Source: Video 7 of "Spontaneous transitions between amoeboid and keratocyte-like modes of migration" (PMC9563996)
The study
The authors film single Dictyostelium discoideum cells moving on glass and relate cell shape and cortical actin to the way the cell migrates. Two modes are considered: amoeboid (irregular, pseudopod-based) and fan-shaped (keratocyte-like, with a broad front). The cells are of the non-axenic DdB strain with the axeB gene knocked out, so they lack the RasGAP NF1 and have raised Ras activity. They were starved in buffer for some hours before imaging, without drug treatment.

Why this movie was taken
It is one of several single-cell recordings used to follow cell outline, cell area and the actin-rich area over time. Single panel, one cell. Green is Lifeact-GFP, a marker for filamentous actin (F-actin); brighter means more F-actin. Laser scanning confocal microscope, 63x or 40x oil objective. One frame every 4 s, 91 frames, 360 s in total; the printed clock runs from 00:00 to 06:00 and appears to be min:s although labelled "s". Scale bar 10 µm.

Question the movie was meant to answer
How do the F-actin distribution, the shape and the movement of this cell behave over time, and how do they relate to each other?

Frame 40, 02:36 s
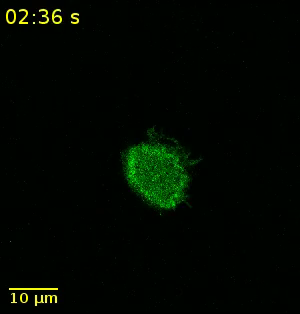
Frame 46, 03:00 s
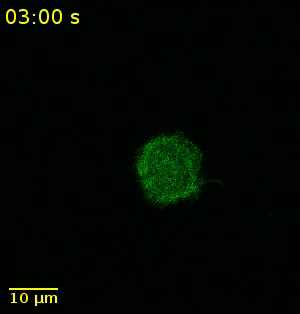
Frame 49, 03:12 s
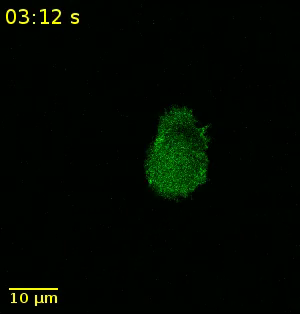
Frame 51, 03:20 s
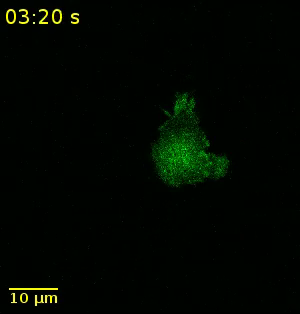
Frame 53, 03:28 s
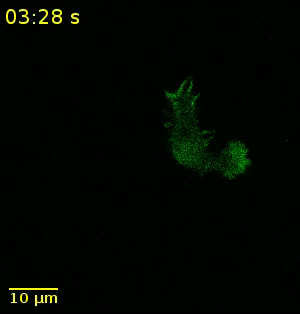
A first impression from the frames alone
A pseudopod escapes the F-actin field before the field collapses. Seen: from frame 47 a pseudopod grows at roughly a right angle to the previous drift. By frame 49 a dim hollow separates it from the field, while about 70% of the footprint is still F-actin-rich. Clear shrinkage comes at frames 51-53. Earlier pseudopods were abandoned or absorbed and the field survived. Inference: a front that decouples from the wave may stretch it, deplete it of activators or actin, or break its symmetry. Alternatively, an already weakening wave no longer captures protrusions. Order does not show cause, and there is one event.

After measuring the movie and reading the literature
Actin sheet dims, pseudopod escapes, sheet collapses
In the one cell filmed, the actin-rich sheet under the cell dimmed by about a quarter some 16 seconds before the pseudopod suspected of destroying it grew out, but a small focus shift could explain that dimming, so the cause of the collapse stays open.

First the limits: this is one breakdown in one cell, with one marker and one plane. No test of cause was possible, and the focus test was too blunt to settle the key point.

The cell drifts for 42 frames with an actin-rich sheet filling most of its underside, core intensity about 80-90. Between frames 42 and 45 the sheet dims by 24%, evenly in all quadrants, while the cell rounds and slows. At frame 47 a lobe pushes out at some 50-60 degrees to the recent drift. The hollow at its base is real: at frame 49 a trough of 38 lies between a tip of 67 and a field near 87. Bright area above grey level 50 is then 67% of the footprint, its usual level; by frame 54 it is nearly gone.

So the described order of lobe, hollow and area loss holds, but the field had already dimmed. The authors' own relative wave area for this cell shows the same first step, to about 0.28 near 174 s, ahead of strong edge extension. That is not independent proof, because it is also an intensity threshold. Thin structures outside the body dim as well, the area above 50 stays in its earlier range, and the total later recovers to 320: a focus shift remains possible.

While the lobe grows, the front loses signal and the rear regains it. That fits local depletion at the base, as the authors describe for another cell, but not loss from the whole field. A second lobe at frames 50-51 was missed by the first reader.

Gaps alone do not predict collapse: 1 of 3 episodes here and 1, perhaps 2, of 14 in Video 1 preceded it. Of four other breakdowns, two show bright area shrinking before a clear gap, without the core dimming first, and two are ambiguous, with lobes visible near the start. This weakens the idea of an escaping front as a sufficient trigger; it does not rule out a contribution.

A weakening sheet that stops absorbing protrusions is the leading reading, at about 0.45, in line with the paper's 'spontaneous breakdown of the basal actin wave' and with experiments where weaker protrusive force turns fans amoeboid. What is left as new is an unremarked two-step order in one cell.

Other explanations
(1) The escaping front destroys the field by stretching or depleting it: about 0.2. For: hollow at frames 49-51, area loss within 4-12 s; the paper argues protrusions compete with the wave for actin; separated lobes are present around the start of dimming in Video 2. Against: earlier dimming; total rises 244 to 320 and the rear quadrant returns to 0.99 while the lobe grows, though this rise could itself be focus returning; 2 of 3 gaps here and 12 of 14 in Video 1 did not precede collapse, which speaks against sufficiency, not against any contribution.
(2) The dip is a focus or excitation shift and the lobe is the first real event, with no causal role shown: about 0.3. For: uniform dip, thin structures dim too, partial rebound, bright area in range. Against: rounding and slowing during the dip; edge width unchanged (weak).
(3) Bleaching or display change: about 0.02; core near 80-90 for 42 frames and abrupt falls.
(4) Other or joint causes, such as contraction of the body: about 0.03. Separately, the smooth centre-bright signal at frames 50-52 may be thick cell body rather than wave; one plane cannot tell.

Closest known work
Nearest: PMC9563996 (opened), same movie: spontaneous wave breakdown, and protrusion-wave competition with local F-actin loss in another cell. Left as new: only the unremarked order in Video 7 (dip, lobe with hollow, partial rebound, collapse between two lobes). PMC6799977 (opened by passages): model and latrunculin B experiments where weaker protrusive force turns keratocyte-like cells amoeboid; no escaping pseudopod in the passages read. PMC8666840 (opened by passages): stable waves give fans, unstable waves give pseudopods; no frame-by-frame breakdown in the passages read. Flemming 2020 and Ecke & Gerisch 2019, cited in the supplement for front protrusions, were not found by search and not read.

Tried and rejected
Focus test by edge width: first version floor-limited, second barely sensitive to known blur; edge gradient in a check returned NaN. Gap detector is unreliable where cells pass under text or the scale bar (Video 2 frames 155-178 and 210-240, Video 3 273-295, Video 6), so Videos 2 and 6 were judged by eye. At depth 0.45 it does not flag main frames 48-49 or the long Video 1 hollow at ~416-430, so it misses some gaps; some single-frame Video 1 hits may be noise. Video 1 areas in a check use a wrong scale (timestamp taken for the bar), so only timing and ratios are used; a check has the corrected scale. In the first Video 1 breakdown the cell touches the crop edge from about frame 84, so its trace in a check is not used as evidence. An earlier draft said four of four other breakdowns put loss first; on checking, only two of four do.

